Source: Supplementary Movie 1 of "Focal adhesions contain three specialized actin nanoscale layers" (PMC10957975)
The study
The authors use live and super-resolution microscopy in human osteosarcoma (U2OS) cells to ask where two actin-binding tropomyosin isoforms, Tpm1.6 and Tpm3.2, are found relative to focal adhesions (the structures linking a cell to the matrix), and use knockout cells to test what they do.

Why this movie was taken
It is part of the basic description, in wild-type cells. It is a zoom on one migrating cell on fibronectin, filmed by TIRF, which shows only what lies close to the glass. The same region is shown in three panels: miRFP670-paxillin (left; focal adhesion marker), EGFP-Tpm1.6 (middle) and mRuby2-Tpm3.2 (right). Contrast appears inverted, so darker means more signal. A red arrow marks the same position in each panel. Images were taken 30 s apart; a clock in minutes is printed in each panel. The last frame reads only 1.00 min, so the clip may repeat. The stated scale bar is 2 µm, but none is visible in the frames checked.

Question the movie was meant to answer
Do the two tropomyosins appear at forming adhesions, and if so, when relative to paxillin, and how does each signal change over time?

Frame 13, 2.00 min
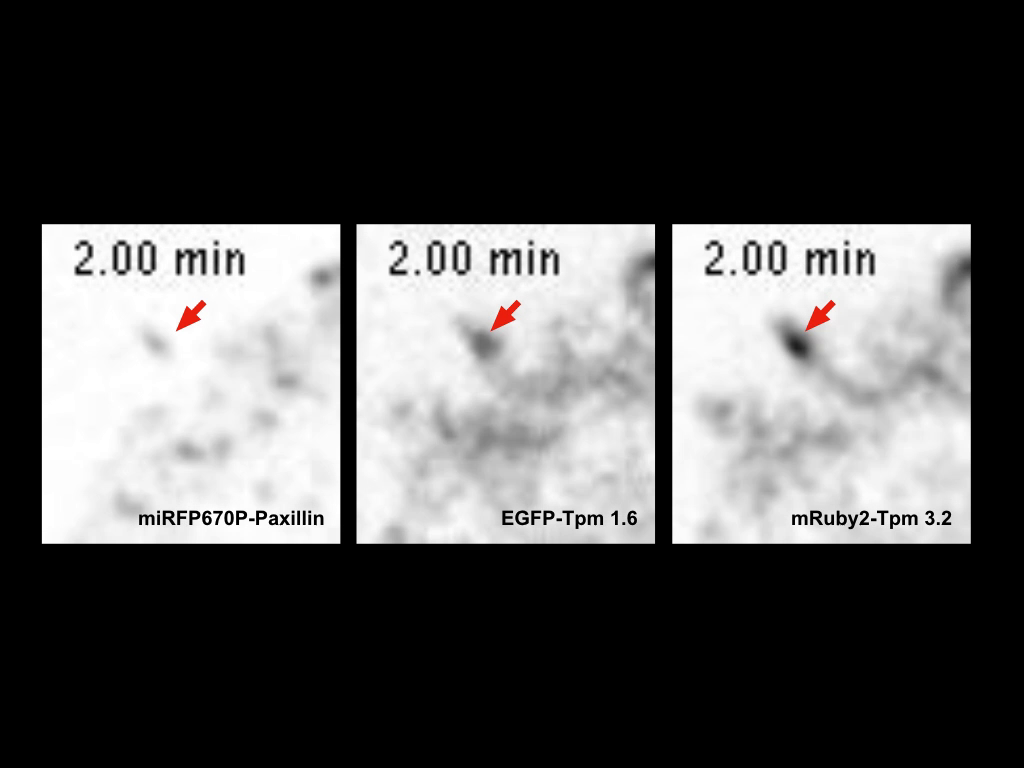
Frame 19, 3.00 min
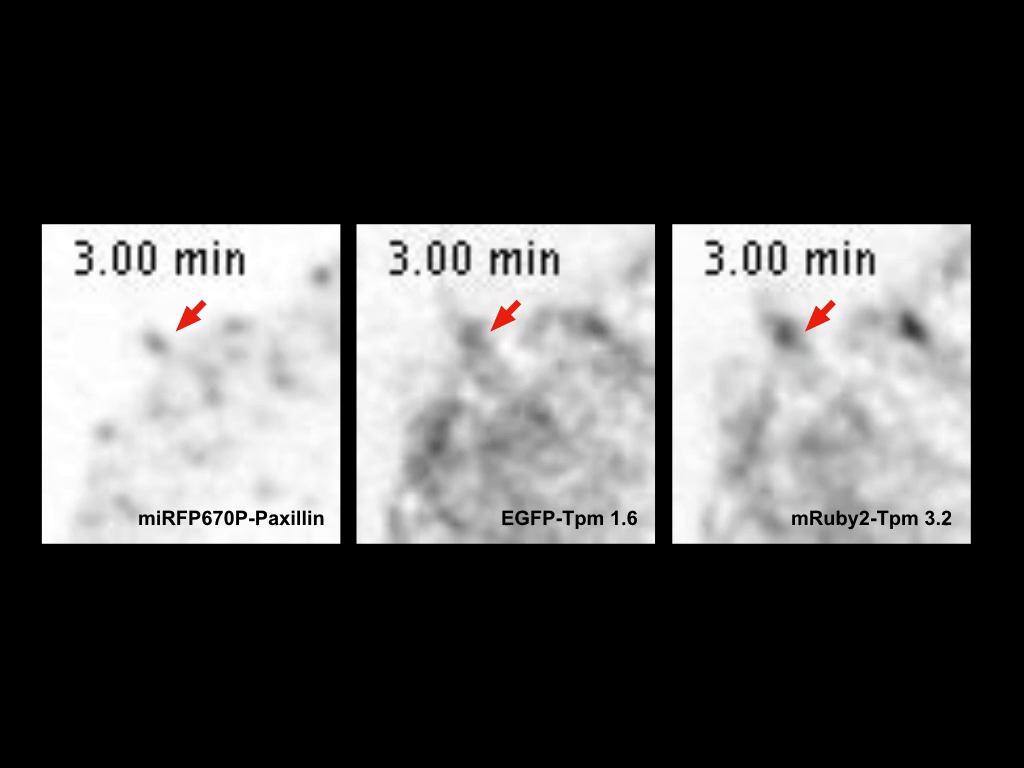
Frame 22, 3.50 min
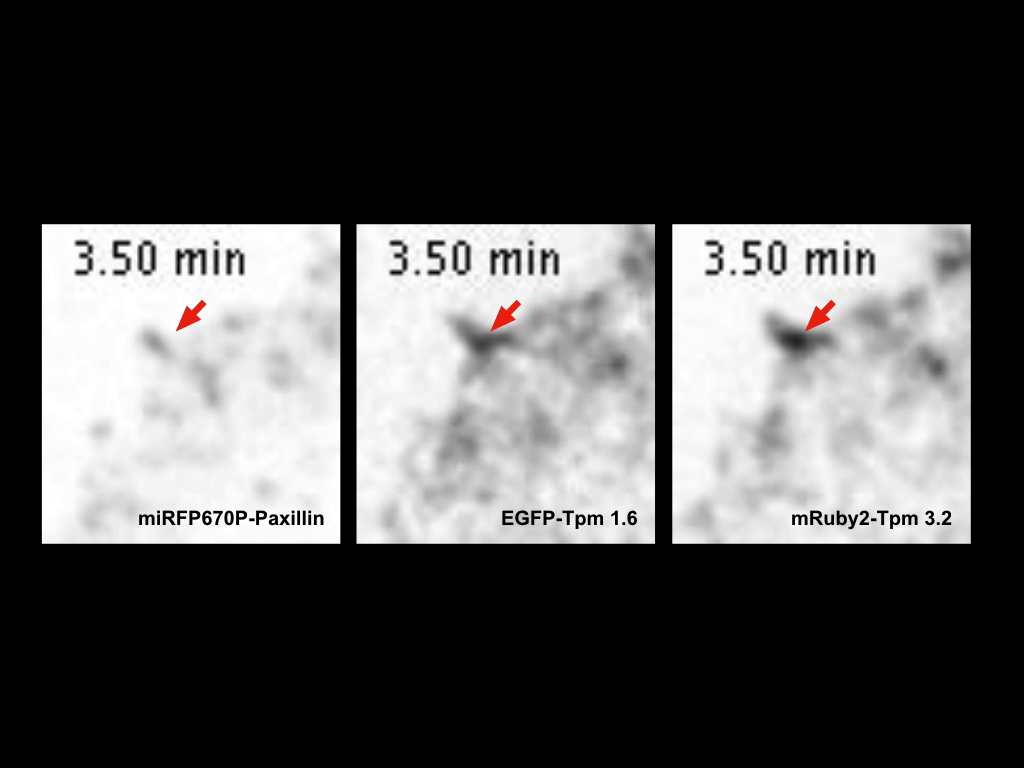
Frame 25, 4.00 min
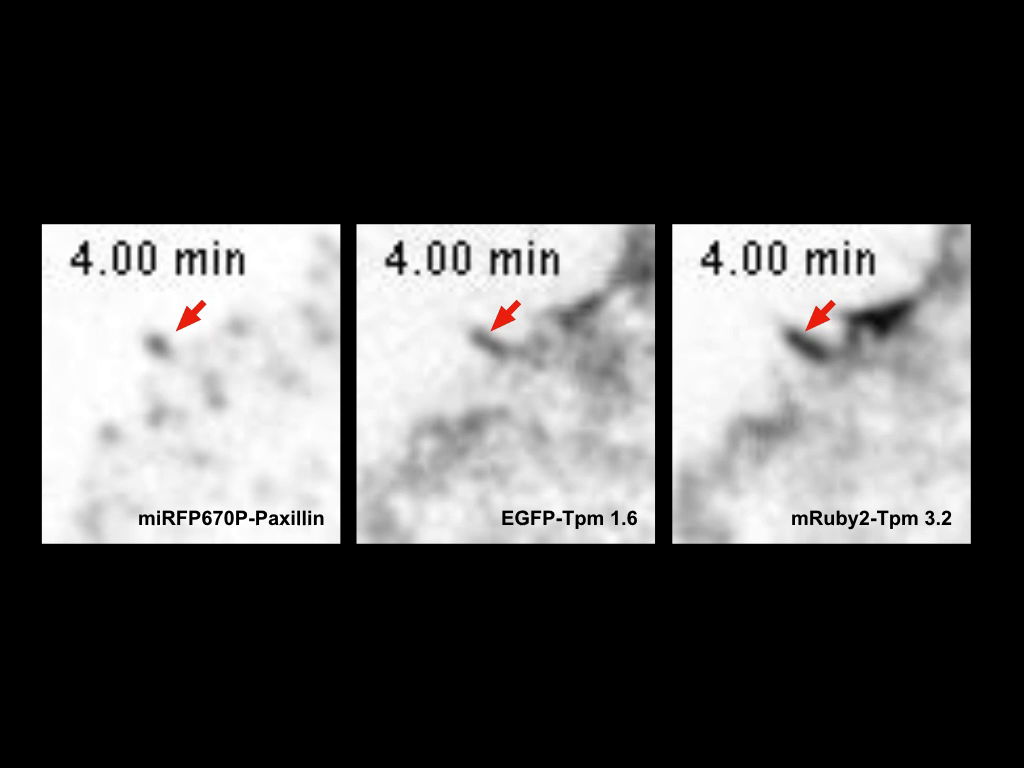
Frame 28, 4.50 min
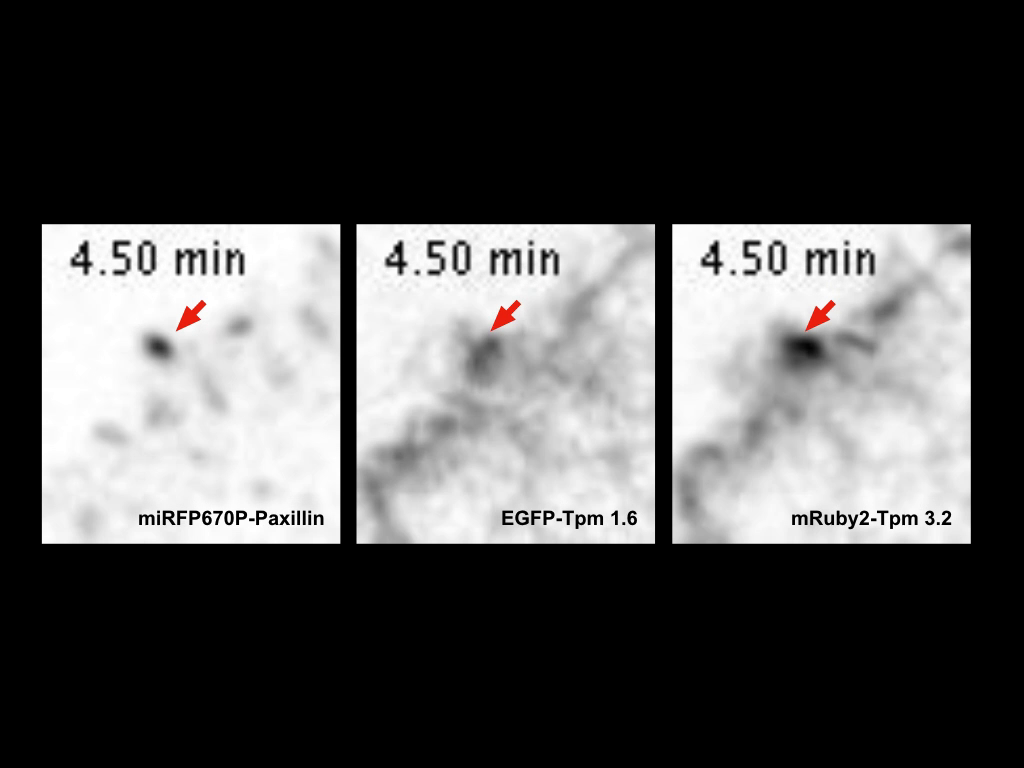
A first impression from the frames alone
Both tropomyosins load a nascent adhesion in an early burst, minutes before paxillin peaks. Frames: the site is empty at 1.00 min. At 1.50 min a thin Tpm3.2 strand crosses it with only a trace of paxillin. At 2.00 min Tpm3.2 is already a dense compact focus and Tpm1.6 is distinct, while paxillin is faint and becomes dense only by 4.50 to 5.00 min. Knowledge: stable tropomyosin-decorated bundles are usually associated with maturing adhesions and stress fibres, whereas lamellipodial Arp2/3 networks are largely tropomyosin-poor. Inference: tropomyosin-coated filaments may help seed the adhesion instead of arriving as it matures. The true order of arrival is unresolved at 30 s.

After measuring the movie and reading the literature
Tropomyosins load one new adhesion faster than paxillin
At one newly forming attachment point, two actin-coating proteins reach half of their signal two minutes before the adhesion marker paxillin; the paper already plots this, and a general actin marker shows a similar lead in other cells, including ones lacking either tropomyosin.

When a cell pushes its edge forward it makes new adhesions, and paxillin is a standard early marker. The reader noticed that at the arrowed site two tropomyosins are strong while paxillin is faint, and suggested that tropomyosin-coated filaments might seed the adhesion.

What is untested comes first: no movie shows actin, tropomyosin and paxillin together, or a membrane marker, so cause cannot be read from these data.

At this one adhesion the timing is real. The site is empty to 1.0 min. At 2.0 min Tpm1.6 and Tpm3.2 stand at 74% and 77% of their own maxima and paxillin at 19%; paxillin peaks at 6.0 min. Half-maximum differs by two minutes. The 'burst' is really a flicker: the largest Tpm3.2 spike, at 4.5 min, comes when paxillin is already at 70%. Order of arrival is unresolved. Nor is the lead general in the movie: across eight new paxillin sites Tpm1.6 leads at six, Tpm3.2 at only four.

Seeding fares less well. Nine strong Tpm3.2 foci formed where paxillin was low; four were not followed by appreciable paxillin in 3 min, and only the arrowed one became a strong adhesion. Five of nine against 34% of control points leaves room for modest prediction. In the paper's other movies, LifeAct precedes paxillin at 21 of 22 new adhesions in wild type, 12 of 12 in the Tpm1 knockout and 21 of 32 in the Tpm3 knockout, where six had paxillin first. Margin points that never gain paxillin show a similar passing LifeAct peak in wild type; at adhesions it persists. In the Tpm1 knockout, though, the peak is higher at adhesions, which speaks for some local actin build-up beyond edge passage. These are single cells, and redundancy is not excluded. The half of the inference that stands is that these tropomyosins can be present early and need not wait for maturation.

The paper already says so: rapid tropomyosin rise, gradual paxillin rise. Fig. 1e shows this adhesion and Fig. 1f plots five. It claims maturation and disassembly roles, not seeding. Supplementary Fig. 1 has static profiles and FRAP only; it places both tropomyosins proximally, matching the inward offset seen here. A review describes earlier live imaging of sequential tropomyosin recruitment.

I conclude that the observation is sound, already in the source paper, and most simply explained by actin arriving with the cell edge before paxillin builds up. The next step would be imaging LifeAct, tropomyosin and paxillin together at 1-2 s, asking whether tropomyosin predicts maturation better than actin alone.

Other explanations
1. Tropomyosin-coated filaments seed or promote the adhesion (about 10%). For: arrowed site; mean of n=5 in Fig. 1f. Against: 4 of 9 foci unfollowed; Tpm3.2 leads at only 4 of 8 sites; adhesions form in both knockouts. Not excluded: redundancy between families or with Tpm1.8/1.9; no double knockout.
2. Membrane approach or ruffling seen by TIRF, with no change in filaments (about 10% as main cause). For: the margin sweeps the site at that time, and the two tropomyosin channels correlate (r 0.73-0.96). Against: compact focus above its ring (Tpm3.2 148 v 18 at 2.0 min). The needed membrane marker does not exist in these movies.
3. Display threshold hiding early paxillin (under 5% as sole cause; may hide the first trace). Against: paxillin rises about 5-fold after 2.0 min while the tropomyosins are already near 75% of maximum.
4. EGFP/mRuby2 bleed-through may make the tropomyosins look alike; it cannot explain the lead over paxillin. Untested.

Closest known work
PMC10957975 (source, opened): same adhesion, same result, quantified in 5 adhesions. Left over after it: only the LifeAct comparison and the fate of foci reported here, which weaken the seeding reading.
PMC3843815 (review, matching passages opened): reports Tojkander et al. 2011, live imaging of tropomyosin isoforms recruited sequentially to focal adhesions and dorsal stress fibres; the passage gives no timing against paxillin.
PMC11240984 (matching passages opened): biochemistry of Tpm1.8/1.9; cites Brayford et al. 2016 on tropomyosin at the leading edge, which was not opened.
PMC8009661 (not opened; abstract opening only): talin and vinculin recruitment to nascent adhesions.

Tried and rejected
A strict detector gave 10, 0 and 5 new adhesions in Movies 4, 5 and 6; the zero was a threshold failure, since new adhesions are plainly visible there. Thresholds relative to background gave 22, 12 and 32. Annulus subtraction did not remove the actin lead, but control margin points showed it does not fully remove edge passage either, so my earlier reliance on it was withdrawn. My earlier wording that equal foci 'predict nothing' was narrowed: 5 of 9 are followed by some paxillin, v 34% of controls. Spliced or repeated frames rejected as a cause. The shorter lead in the knockouts is not claimed (one cell each). The first call failed on memory.

